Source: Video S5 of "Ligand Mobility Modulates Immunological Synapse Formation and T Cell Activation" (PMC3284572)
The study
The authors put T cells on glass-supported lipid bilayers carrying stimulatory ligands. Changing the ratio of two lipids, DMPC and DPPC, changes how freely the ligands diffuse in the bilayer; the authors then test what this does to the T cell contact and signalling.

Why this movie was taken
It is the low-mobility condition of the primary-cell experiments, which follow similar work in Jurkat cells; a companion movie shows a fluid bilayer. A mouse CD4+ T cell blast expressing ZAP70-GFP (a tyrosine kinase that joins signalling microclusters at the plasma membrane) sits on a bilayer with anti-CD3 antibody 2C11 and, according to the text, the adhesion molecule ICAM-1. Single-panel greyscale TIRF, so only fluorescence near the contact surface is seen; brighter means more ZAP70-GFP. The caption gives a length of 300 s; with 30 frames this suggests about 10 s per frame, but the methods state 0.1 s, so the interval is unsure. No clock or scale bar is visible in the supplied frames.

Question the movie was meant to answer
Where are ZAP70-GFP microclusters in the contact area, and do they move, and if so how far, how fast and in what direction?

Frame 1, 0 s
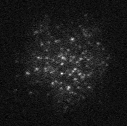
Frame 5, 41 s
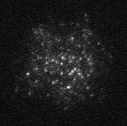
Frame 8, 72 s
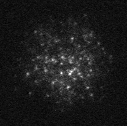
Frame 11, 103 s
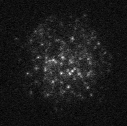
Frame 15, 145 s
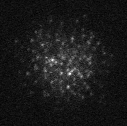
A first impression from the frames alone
Outer clusters lose ZAP70 where they sit while inner sites keep or gain it, so loss depends on position without transport. Seen: the isolated cluster below the field is among the brightest until about 93 s, and the left-margin cluster is strong until about the same time. Both then weaken at nearly unchanged positions, while a site in the left part of the central field becomes dominant at 197 s and 269-290 s. The outer decline starts before the main edge dimming (155-197 s). Known: on fluid bilayers ZAP70 leaves receptor clusters as they travel inward, and clusters held at the periphery tend to signal longer. Inference: here the order looks reversed (outer ends first) and no journey is needed, so kinase release may follow local cluster age, membrane apposition or a radial cue such as phosphatase or actin state. Lifting of edge membrane out of the TIRF field is the main rival explanation.

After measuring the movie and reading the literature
Still ZAP70 spots fade; position rule unproven
In one T cell on a low-mobility ligand surface, many ZAP70 spots fade without travelling, more strongly near the rim, but rim spots are also fainter and lie where the diffuse signal is falling, so this movie cannot show that position itself drives the loss.

This is one cell, and the tests that would separate kinase loss from membrane lifting (a membrane dye, labelled receptor, more cells) cannot be run on it. The one internal test of retraction that could be run came out against retraction as the sole cause.

On a nearly immobile ligand bed ZAP70 clusters hardly travel, so loss can be read at a fixed place. The three outer spots the reader named fall by more than half within about a pixel, while the inner-left one triples. Across 76 early sites, retention declines from 0.82 at the centre to 0.13 at the rim, and 26 of 36 inner against 18 of 49 outer sites are found again at the end. Drift and total light loss are small.

The wider description is weaker. Eight of the 12 innermost sites also lose signal, and the outer fall does not clearly precede edge dimming. The trend vanishes if sites are chosen from the whole movie, and summed peak intensity falls alike in every ring except the outermost.

What distinguishes outer clusters may be brightness as much as position. In the brightest third, 7 of 7 outer and 19 of 22 inner sites persist; fitted together, brightness predicts persistence, while the radius effect is negative with an interval spanning zero. Turnover works both ways: few late outer clusters were present early. The low-mobility Jurkat movie keeps 11 of 17 inner and 10 of 18 outer sites, so the pattern repeats in 0 of 1 comparable movie.

Rim withdrawal probably contributes. The contact shrinks by a quarter, diffuse light falls at the rim, and clusters fluctuate with their surroundings. Yet among sites at equal radius, loss does not follow local diffuse loss (rho 0.02, 53 sites), and every ring loses more than diffuse change predicts. Dividing by diffuse light flattens the trend but creates one in the reversed movie, so it proves nothing alone. The named outer spots were bright and still faded, which faintness does not explain.

The best account, about 60%, is general fading and turnover of stationary clusters, made to look radial by fainter clusters and a shrinking rim. Fading, turnover and shrinkage are seen; their causes are untested. Release set by position remains possible, about 10%.

The source paper shows stationary tracks but no intensity by position. Loss of signalling molecules from immobile receptors is known, and trapped peripheral receptors are reported to signal longer, not shorter.

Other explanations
1. Rim lifting or retraction alone: about 20%. For: shrinking area, rim diffuse loss, common fluctuations. Against: the same-radius and sector tests, and excess loss in all rings. GFP-kinase is not a membrane marker.
2. Position-dependent kinase release (the reader): about 10%. For: raw trend, 26/36 against 18/49 sites kept, nominal 2-frame lead, radius coefficient negative though its interval spans zero. Against: brightness accounts for much of it, bright outer sites 7/7 kept, new outer peaks appear, S1 shows 0 of 1 repeats.
3. Cluster age: included in the best explanation, not separable, because the movie starts after contact.
4. Small movement off the fixed pixel: contributes (0.31 becomes 0.49 with a 3x3 maximum at 0.7-0.9 R), but not at the named sites, within about 1 px.
5. Bleaching, drift or uniform defocus alone: about 3%. Light falls 10%, drift 0.5 px, centre brightens; some bleaching may add to uniform fading.
6. Regression to the mean from picking bright sites: adds loss in all rings; reversed movie has no raw radial trend, so it does not by itself give one.

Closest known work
Nearest opened: PMC3284572 (source): stationary ZAP70 clusters and slightly reduced spreading on this bilayer. Left as new: only the description of in-place fading and turnover in one cell.
PMC4923147 (passages opened): ZAP70 moves a short way inward and disappears; on immobilised anti-CD3 downstream molecules (SLP76, Nck, WASP) leave immobile TCR. Same: loss without receptor transport. Differs: not ZAP70 on the immobile surface, no radius.
PMC12993941 (passages opened): immobile ICAM1 keeps signalling peripheral; cites barrier-trapped TCR keeping phosphotyrosine longer. Opposite to the reader's order; TCR ligand mobile.
PMC7870797 (passages opened): c-Cbl and ubiquitin limit microcluster lifetime; no radius found.
PMC6336795, PMC3421155, PMC7177831: abstract openings only.

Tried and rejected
- My first draft called the pattern an artefact of retraction at 80%. The same-radius test (rho 0.02, 53 sites) and sector test (rho -0.11) went against that, so it is lowered.
- Cluster/diffuse normalisation as proof: rejected, since it creates a trend on the reversed movie.
- Partial correlation with radius given diffuse change (-0.04, p 0.71): too little power because of collinearity.
- Peak following: outermost tracks jump (median 5 px).
- S3 registration followed clusters (27 px false drift); rerun unregistered, clusters move, not comparable.
- At 0.45-0.9 R, sites keeping more diffuse signal kept 0.45 (mean), others 0.28; medians 0.42 and 0.34, not tested for significance and still confounded with radius.

